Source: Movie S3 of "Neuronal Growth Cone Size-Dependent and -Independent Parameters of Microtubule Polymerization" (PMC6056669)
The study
The authors culture dorsal root ganglion (DRG) neurons from adult transgenic mice, film their growth cones live, and track growing microtubule plus ends automatically to ask how microtubule polymerization relates to growth cone shape and behaviour. Wild-type neurons are compared with neurons lacking the microtubule-associated protein MAP1B.

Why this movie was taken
It shows several wild-type growth cones in one field. The neurons stably express YFP-EB3, shown in grey; it marks polymerizing microtubule plus ends as bright moving spots ("comets"), and its dimmer cytoplasmic background shows the growth cone outline. Cells grow on poly-lysine and laminin; no guidance cue or drug is described. Spinning disc confocal, 63x oil objective, single panel, no printed clock. Frames are 2 s apart in cycles of about 1 min (33 frames), repeated every 10 min; the cycles are joined, so the picture jumps between them. The 99 frames fit three cycles (inferred from the frame count). Scale bar 10 µm.

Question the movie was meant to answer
How does each growth cone's position change between cycles, and in which directions do the comets move within a cycle?

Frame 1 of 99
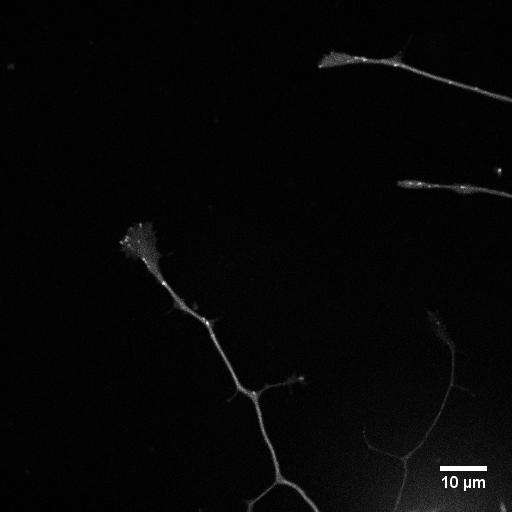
These adult sensory neurons are regrowing axons on laminin, each led by a growth cone, the motile tip where an actin-rich periphery meets microtubules arriving from the shaft. EB3 binds the freshly added, GTP-rich cap of a growing microtubule and falls off as the lattice matures, so each YFP-EB3 comet marks an end that is polymerizing now; stable or shrinking microtubules stay unseen. In axons generally, most plus ends point toward the tip, so comets should run outward, while in the growth cone actin retrograde flow and bundles can deflect them. The movie tests whether comet direction goes with where each tip moves over tens of minutes.

At the start the tips are in different states. One axon ends in a spread fan roughly 8.5 µm wide, with several comets clustered at one side of its leading margin, so microtubules there have already grown through to the periphery; that bias might foreshadow a turn, but one frame cannot show it. Two neighbours have slimmer tips, one a narrow wedge and the other club-like, with comets in line along the axis, as expected of bundled microtubules. A fourth, dimmer axon probably expresses less reporter or lies out of focus. Comets also dot the shafts, and a comet-like spot sits at the end of a side branch, suggesting that polymerization is not confined to main tips.

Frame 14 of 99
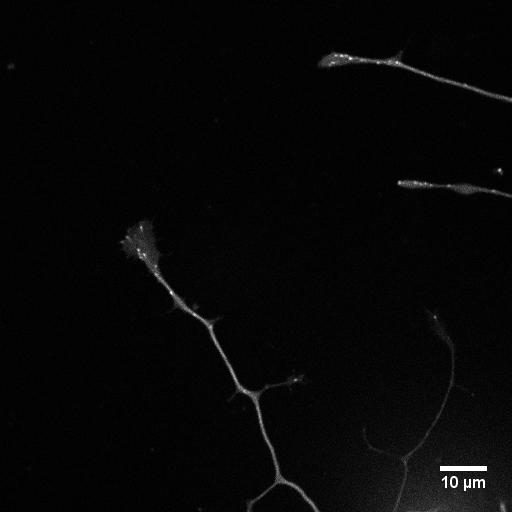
Microtubule ends polymerize and are replaced over these 26 s while the growth cones hardly move, so comet turnover is much faster than tip displacement. In the shaft behind the fan, comets step toward the tip, one at roughly 0.15-0.2 µm/s, consistent with plus ends pointing outward. The fan's original marginal cluster thins until its distal part is nearly empty, while comets line up at the neck; a few then reappear in the periphery. EB3 leaves an end when growth pauses or turns to shrinkage, so the first arrivals probably stopped near the actin-rich margin and new ends followed. The individual ends were short-lived, but the bias was not: the replacements keep to the same side, and about two-thirds of the comets in the fan's broad part lie in that half. The growth route is therefore more persistent than the microtubule ends that use it, perhaps because the bundle enters the fan along that flank.

The wedge-shaped cone now carries several comets along one edge, and the club-like cone has one at its extreme tip, yet neither advances. In the side branch, comets vanish and return, indicating intermittent growth. A comet in the dim cone shows polymerization there too.

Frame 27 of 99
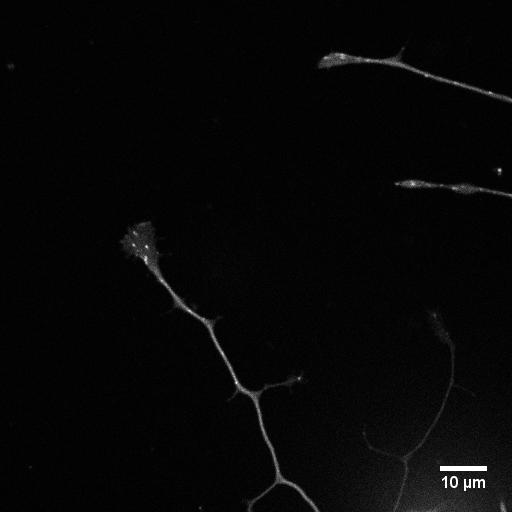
Microtubules keep feeding into the fan from its neck, and over these 26 s its margin stays within about 0.2 µm, too short a time to say whether tip-directed growth moves the cone. One comet behind the fan steps steadily toward the tip at about 0.12-0.13 µm/s; another passes from the neck into the middle of the fan at nearly 0.2 µm/s. That central comet is the exception: about two-thirds of the ends in the broad part of the fan still polymerize in the half that held the first cluster, so the early bias persists. A comet already near the distal margin creeps outward and then disappears while the margin stays put. That end probably paused or began shrinking, perhaps against retrograde-flowing actin, although leaving the focal plane would look the same.

The club behaves differently. A bright comet reaches its end, and the tip pushes out a narrow nub of about 0.5 µm with the comet at its point; the comet then fades while the nub remains. Microtubule growth and protrusion go together here, though which drives which cannot be seen. The side branch loses its comet and then regains one at its tip, about 1 µm farther out, and a spot lights up for a few seconds at the end of a small spur beside it. The wedge shows fewer distinct comets and does not advance.

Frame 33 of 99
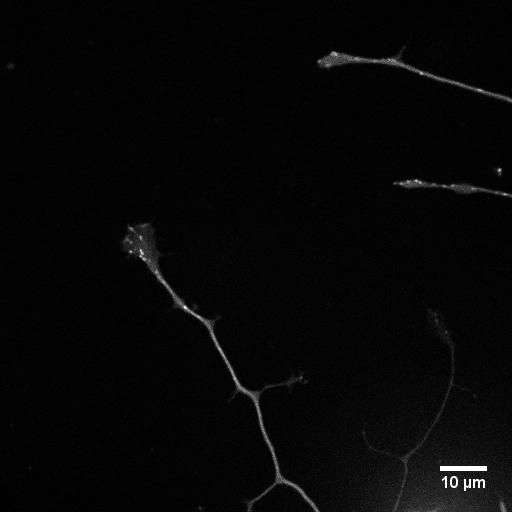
Microtubule growth stays lopsided in the fan: over these 12 s, as in the preceding minute, most plus ends polymerize in the same half, from the neck to the distal corner, while the outer part of the opposite flank holds few. One microtubule in the middle grew about 2 µm outward at roughly 0.18 µm/s, whereas an end nearer the distal corner covered only about half that distance. This fits slowing at the actin-rich edge, though two ends cannot prove it. The corner that this end reaches extends by about 0.4 µm, so local protrusion accompanies its arrival, while the rest of the fan stays put.

The side branch shows a stall: its tip comet brightens, stays in place for several seconds, then fades without the branch lengthening, probably because growth was blocked and the EB3-binding cap was lost. The club's narrow nub gains perhaps another 0.2 µm with comets following behind it, and comets run along one edge of the wedge, which does not advance. If the cycle length is as inferred, this ends the first cycle, so the next position should test whether the fan's bias matters.

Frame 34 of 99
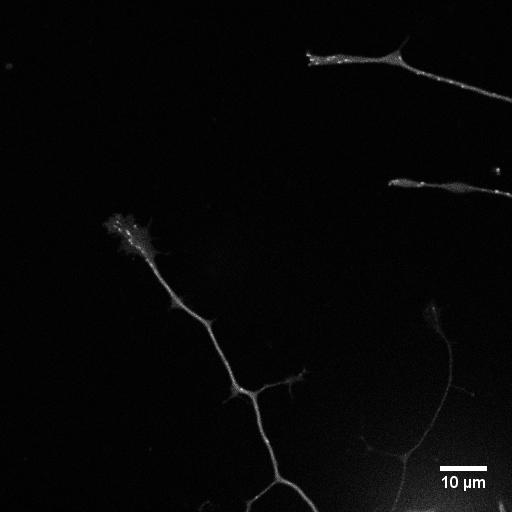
Growth cones advance by different amounts in the unfilmed gap, about 9 minutes if the stated schedule holds. After allowing for a slight field drift, the former fan has moved its leading edge roughly 3.5 µm and remodelled into an elongated lobe with filopodia. Its front has swung by about 12° toward the flank where microtubules polymerized throughout the first cycle, and comets now line up from the neck into this lobe. The link between comet bias and turning therefore gains one example. In human neurons, growth cones often turned away from a spot where EB1 was inactivated (PMC9917429), so growing microtubules can steer; here, though, protrusion may have come first, with microtubules following the new actin-rich territory.

The wedge extends about 2.3 µm into a slim, blunt tip with comets at its very end, the dim cone advances about 1.7 µm, and the club, with a comet at its tip, about 0.9 µm. The side branch changes its tip processes with little net gain. Even the fastest cone averages only about 0.4 µm/min, some 20 times slower than the comets, so most polymerization is probably turnover rather than net elongation. At that rate a filmed minute should bring only a few tenths of a micrometre, which is why the cones looked almost still before.

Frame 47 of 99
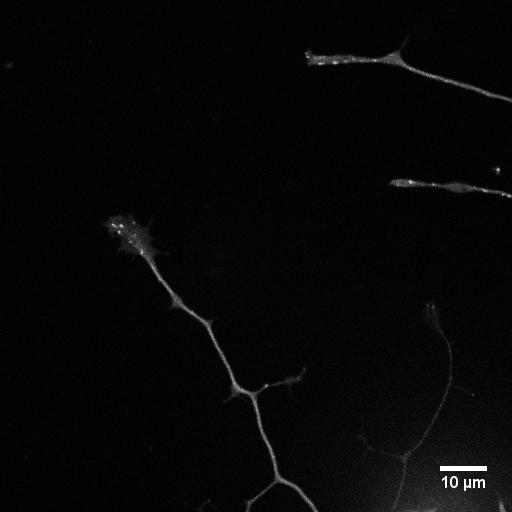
Microtubules keep polymerizing into the lobe that replaced the fan, and over these 26 s the lobe's edge does not measurably move. The comet line seen at the start of this cycle was transient: the comets spread, though about two-thirds still lie in the half toward which the cone had turned, then the brightest gather within a few micrometres of the distal margin while others still enter from the neck. Microtubules released from the tight neck bundle probably splay as they approach the actin-rich edge.

In the shaft behind the side branch, one comet runs away from the tip on a single unbroken path, covering about 3.5 µm at 0.14 µm/s. That microtubule points backward, with its plus end toward the rear. Such ends are rare: in cultured adult DRG neurites 98% of EB3 comets ran outward (PMC12876149). Another comet moves outward along the side branch's stalk at roughly 0.1 µm/s, so the branch receives microtubules from its base.

The dim cone now has two comets side by side near its front. The club loses its tip comet, and the wedge polymerizes along one edge, neither clearly advancing.

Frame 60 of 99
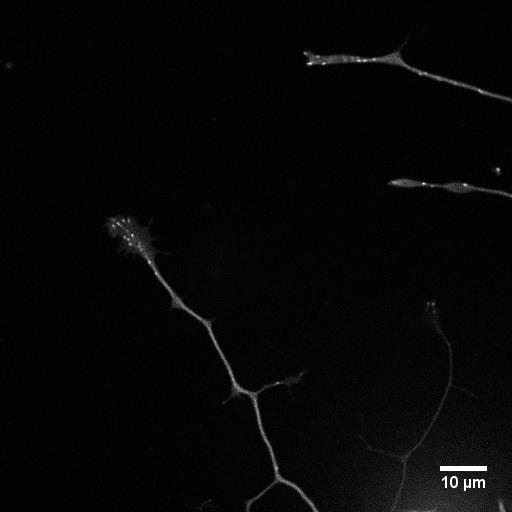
The main growth cone now has more microtubule ends polymerizing at once, roughly a dozen or more by the end against nine or ten before. The axon shaft supplies many of them: a comet enters at the neck and steps about 1.5 µm into the lobe in 8 s, near 0.2 µm/s, and others follow. They fan out as the neck bundle loosens, but for most of this interval about two-thirds remain in the half toward which the cone had turned. The lobe's edge gains at most 0.2 µm in 26 s, about what its earlier average of 0.4 µm/min would give, so this added growth produces no visible surge. Actin flow and adhesion, unseen here, probably set that pace.

The backward-running comet in the shaft behind the side branch continues toward the rear at a slower 0.1 µm/s, so this backward-pointing microtubule has now grown for nearly a minute. In the side branch, the stalk comet moves about 2.5 µm outward at 0.1 µm/s on one continuous path without lengthening the tip. The club's bulb loses its bright comet, while others occupy its narrow neck and the swelling behind. The dim cone again shows comets at its front, which stays put, and the wedge polymerizes in both its neck and tip, creeping perhaps 0.3 µm.

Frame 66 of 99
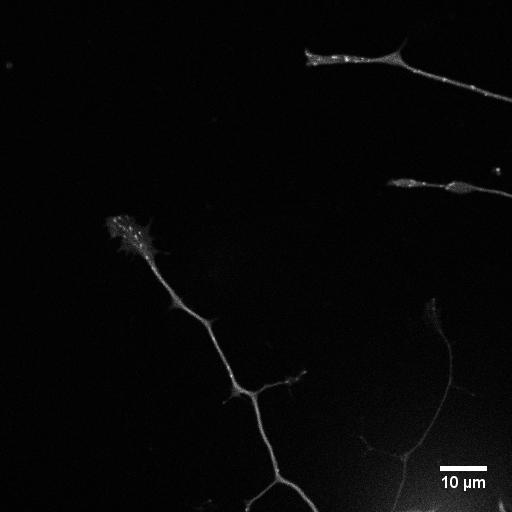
Microtubules grow steadily through the narrow parts of the club-like axon, showing that its stationary tip is still supplied with polymerizing ends. A comet in the swelling behind it tracks along one side and reaches the next constriction, covering nearly 3 µm in 12 s (about 0.23 µm/s). A second comet passes from the neck into the bulb at roughly 0.17 µm/s. Both head outward, as does one in the wedge's shaft at about 0.12 µm/s, so their plus ends point toward the tip. The side-hugging path suggests that the microtubule follows the membrane or a bundle rather than crossing the swelling, yet the club does not lengthen.

The main lobe stays put, and its comets even out between the two halves after favouring one of them for most of this cycle. The side branch's stalk comet reaches the terminal enlargement while another brightens at the tip. The dim cone loses its distinct front comets as a thin protrusion extends perhaps 0.5 µm, close to the detection limit. If the inferred schedule holds, the second cycle ends here; the next position can show whether the cone keeps turning toward the flank its comets favoured or straightens.

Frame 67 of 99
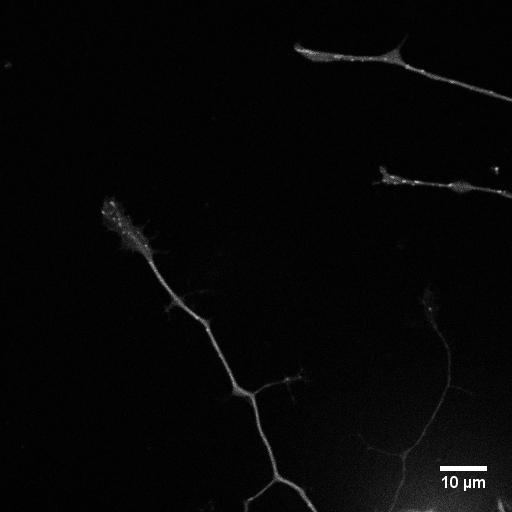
After another unfilmed gap, about 9 minutes if the schedule holds, every main growth cone has advanced. The main lobe's front is roughly 3.3 µm farther out, while its neck stays nearly in place, so the cone lengthened and slimmed without its rear consolidating into new shaft. Its front has swung back by about 6°, away from the flank it had turned toward. Comets favoured that flank for most of the last cycle and evened out only at its end, so a modest bias did not predict this swing; the earlier match between bias and turning may have been chance. Comets already reach the new front, but whether microtubules or actin-based protrusion led was not filmed.

The wedge gains about 1.8 µm and the dim cone about 2 µm. The club reshapes its bulb into a small forked cone, with its body about 1 µm forward and its longest prong nearly 3 µm, so a minute of immobility was a poor guide to its later behaviour. The side branch does not lengthen; its tip comet is gone, fine processes replace the bright end, and a bright comet sits where the terminal fork begins. Thin filopodia appear on the shaft behind the main cone, while a spur near the branch base almost disappears, so local protrusion and retraction continue there.

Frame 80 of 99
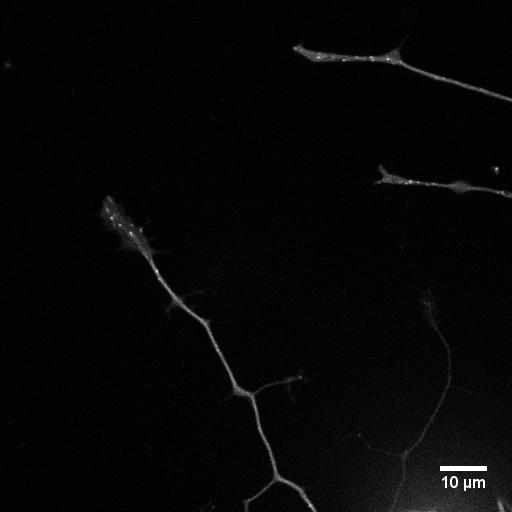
Microtubule ends keep growing through the axons and growth cones, and over these 26 s none of the main cones moves more than about 0.3 µm, within what a rate of 0.2-0.4 µm/min would give. In the main lobe, the comets scattered at its front at the start are lost, and the later ones form a loose line from mid-lobe toward the front. Microtubules probably pause or shrink near the actin-rich edge while others grow up behind them. One comet appears to creep about 2 µm along a flank in 14 s (0.16 µm/s), ending near a small lateral process; ends that stray from the axis could support side protrusions, though this process does not visibly grow.

Backward growth shows up again. In the shaft behind the wedge, one comet runs about 4 µm away from the tip at near 0.2 µm/s and meets an outward-running one, and a second covers nearly 2 µm in the main shaft. Opposed microtubules therefore share these axons, as a minority.

A comet at the side branch's terminal fork creeps just under 1 µm outward and fades; a separate spot already at the tip brightens later, without lengthening the branch. In a thin branch of the dim axon, a comet grows about 1 µm to the branch's end and stays there, perhaps stalled. The club's fork changes little while comets occupy its neck.

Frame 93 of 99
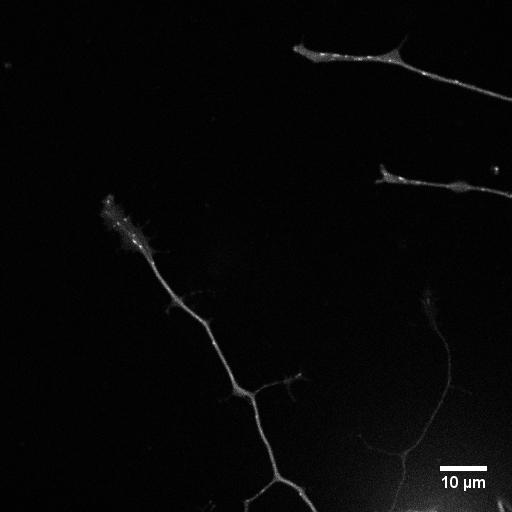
The main lobe replaces its polymerizing ends from behind: the number of comets stays near a dozen while the brightest shift from its front to its rear, and the margin stays still for another 26 s. Comets first gather near its front for roughly 14 s and then mostly disappear, though one remains at the tip. A bright pair next enters the rear of the lobe, stepping about 0.8 µm outward in the last 4 s (near 0.2 µm/s). The front ends probably paused or began to shrink, though loss of focus is possible. With so few comets, their position reflects when each microtubule began growing as much as any steering.

The spot on the dim axon's thin branch persists for several seconds and then fades without extension, supporting my guess of a stalled end. In the side branch, a comet seems to creep from fork to tip, under 0.1 µm/s if it is one end, again without lengthening it. Behind the wedge, a comet again runs away from the tip, about 3 µm at roughly 0.13 µm/s and in line with the earlier backward run, so probably the same microtubule. Outward comets pass it in the same shaft and others occupy the club's neck, but neither cone advances.

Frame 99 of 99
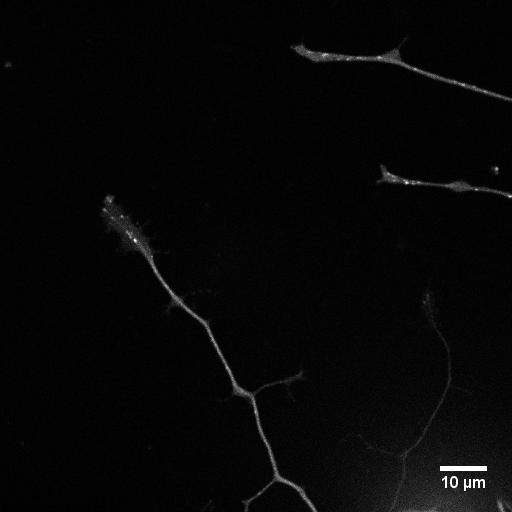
Microtubule ends keep entering the main lobe from its rear, and the cone again holds its position over these last 12 s. The rear member of the bright pair moves about 1.8 µm outward (0.15 µm/s, if it is one comet throughout), while smaller comets reappear ahead of it, including near one flank. The distal region that had mostly emptied is thus being resupplied. The side branch's tip comet stays nearly in place and then fades without elongation, another probable stall. Comets still occupy the wedge and the club's neck; the wedge extends a fine point by about 0.3 µm, and the club's longer prong shortens by about as much.

Across the movie, the main cone gained roughly 7.7 µm, the wedge 5, the dim cone 4 and the club about 2.5 for its body and 4 for its longest prong. Most of this falls between cycles because most of the time does: the average is about 0.25 µm/min in the gaps and 0.2 ± 0.1 µm/min while filmed, so the data fit slow, uneven creep as well as sudden steps. Comets ran mostly outward throughout, with a few clear backward runs in the shafts, so polymerization continues whatever the tip does. Comet bias preceded one turn toward its side and one swing away from it, and cannot show whether microtubules steered the cone or followed its actin-based protrusion.

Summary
Adult sensory axons feed growing microtubules from the shaft through the neck into the growth cone. There YFP-EB3-marked ends spread out, stall or disappear, and new ends replace them. Followable comets run at about 0.08-0.24 µm/s, mostly outward, while the cones creep at about 0.2-0.4 µm/min, some tens of times slower. Each filmed minute therefore shows little movement. In cycle 1 (0-64 s), individual comets in the main fan-shaped cone are short-lived, but about two-thirds of them stay in the same half throughout. By cycle 2 (about 10 min on the inferred schedule) the cone has become an elongated lobe swung about 12° toward that flank. By cycle 3 (about 20 min) it has lengthened further and swung back about 6°, while its neck stays nearly in place. The wedge and dim cones also advance. The club reshapes into a small fork. The side branch keeps receiving growing ends without clearly lengthening. Actin and adhesion, unlabelled here, probably set the pace of advance.

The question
The movie answers this partly. Most position change appears at the joins (33 to 34, 66 to 67), where nearly all the elapsed time lies. After drift correction, the main cone gains about 7.7 µm overall, the wedge 5, the dim cone 4 and the club 4 by its longest prong (about 2.5 for its body). Averaged over cones, the rate is about 0.25 µm/min in the gaps and 0.2 ± 0.1 µm/min while filmed, so the cones need not stop and jump. Within cycles, comets move mostly outward, spreading or following flanks inside cones. Clear exceptions run backward in the shafts: one behind the side branch (34-61, over 6 µm), one behind the wedge (67-94, probably a single comet) and a short one in the main shaft (67-75). Such ends are about 2% in cultured adult DRG neurites (PMC12876149). Direction does not distinguish faster from slower cones. Three positions and unfilmed gaps prevent a firm link.

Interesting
First, the main cone turned toward the half where its comets had stayed for a whole minute (frames 1-34), but then swung back although comets had favoured the other side for most of cycle 2 (34-67). In human neurons, local loss of EB1 activity can make growth cones turn away (PMC9917429), so microtubules may steer; here they may equally follow actin-rich protrusion. Confidence in a link is low: one case for and one against. Continuous two-colour imaging of EB3 and actin, with local photoinhibition of microtubule growth, would test the order.

Second, comets reaching a tip have different outcomes. In the side branch they stay and fade without lengthening it (frames 27-33, 93-99), whereas the club's end pushed out about 0.5 µm with a comet at its point (frames 20-27) and the fan's corner about 0.4 µm as a comet arrived (27-33). Supply alone may not be enough for growth. I am fairly sure of these events, less so that the fading spots are stalls rather than focus loss. A tubulin label in z-stacks and mild actin or myosin II inhibition would test this.

Third, the main cone's front advanced while its neck stayed nearly fixed (frames 66-67), so protrusion may outpace consolidation into shaft. I am fairly confident for this cone. Longer continuous filming with membrane and adhesion markers, in wild-type and MAP1B-deficient neurons, would test it.

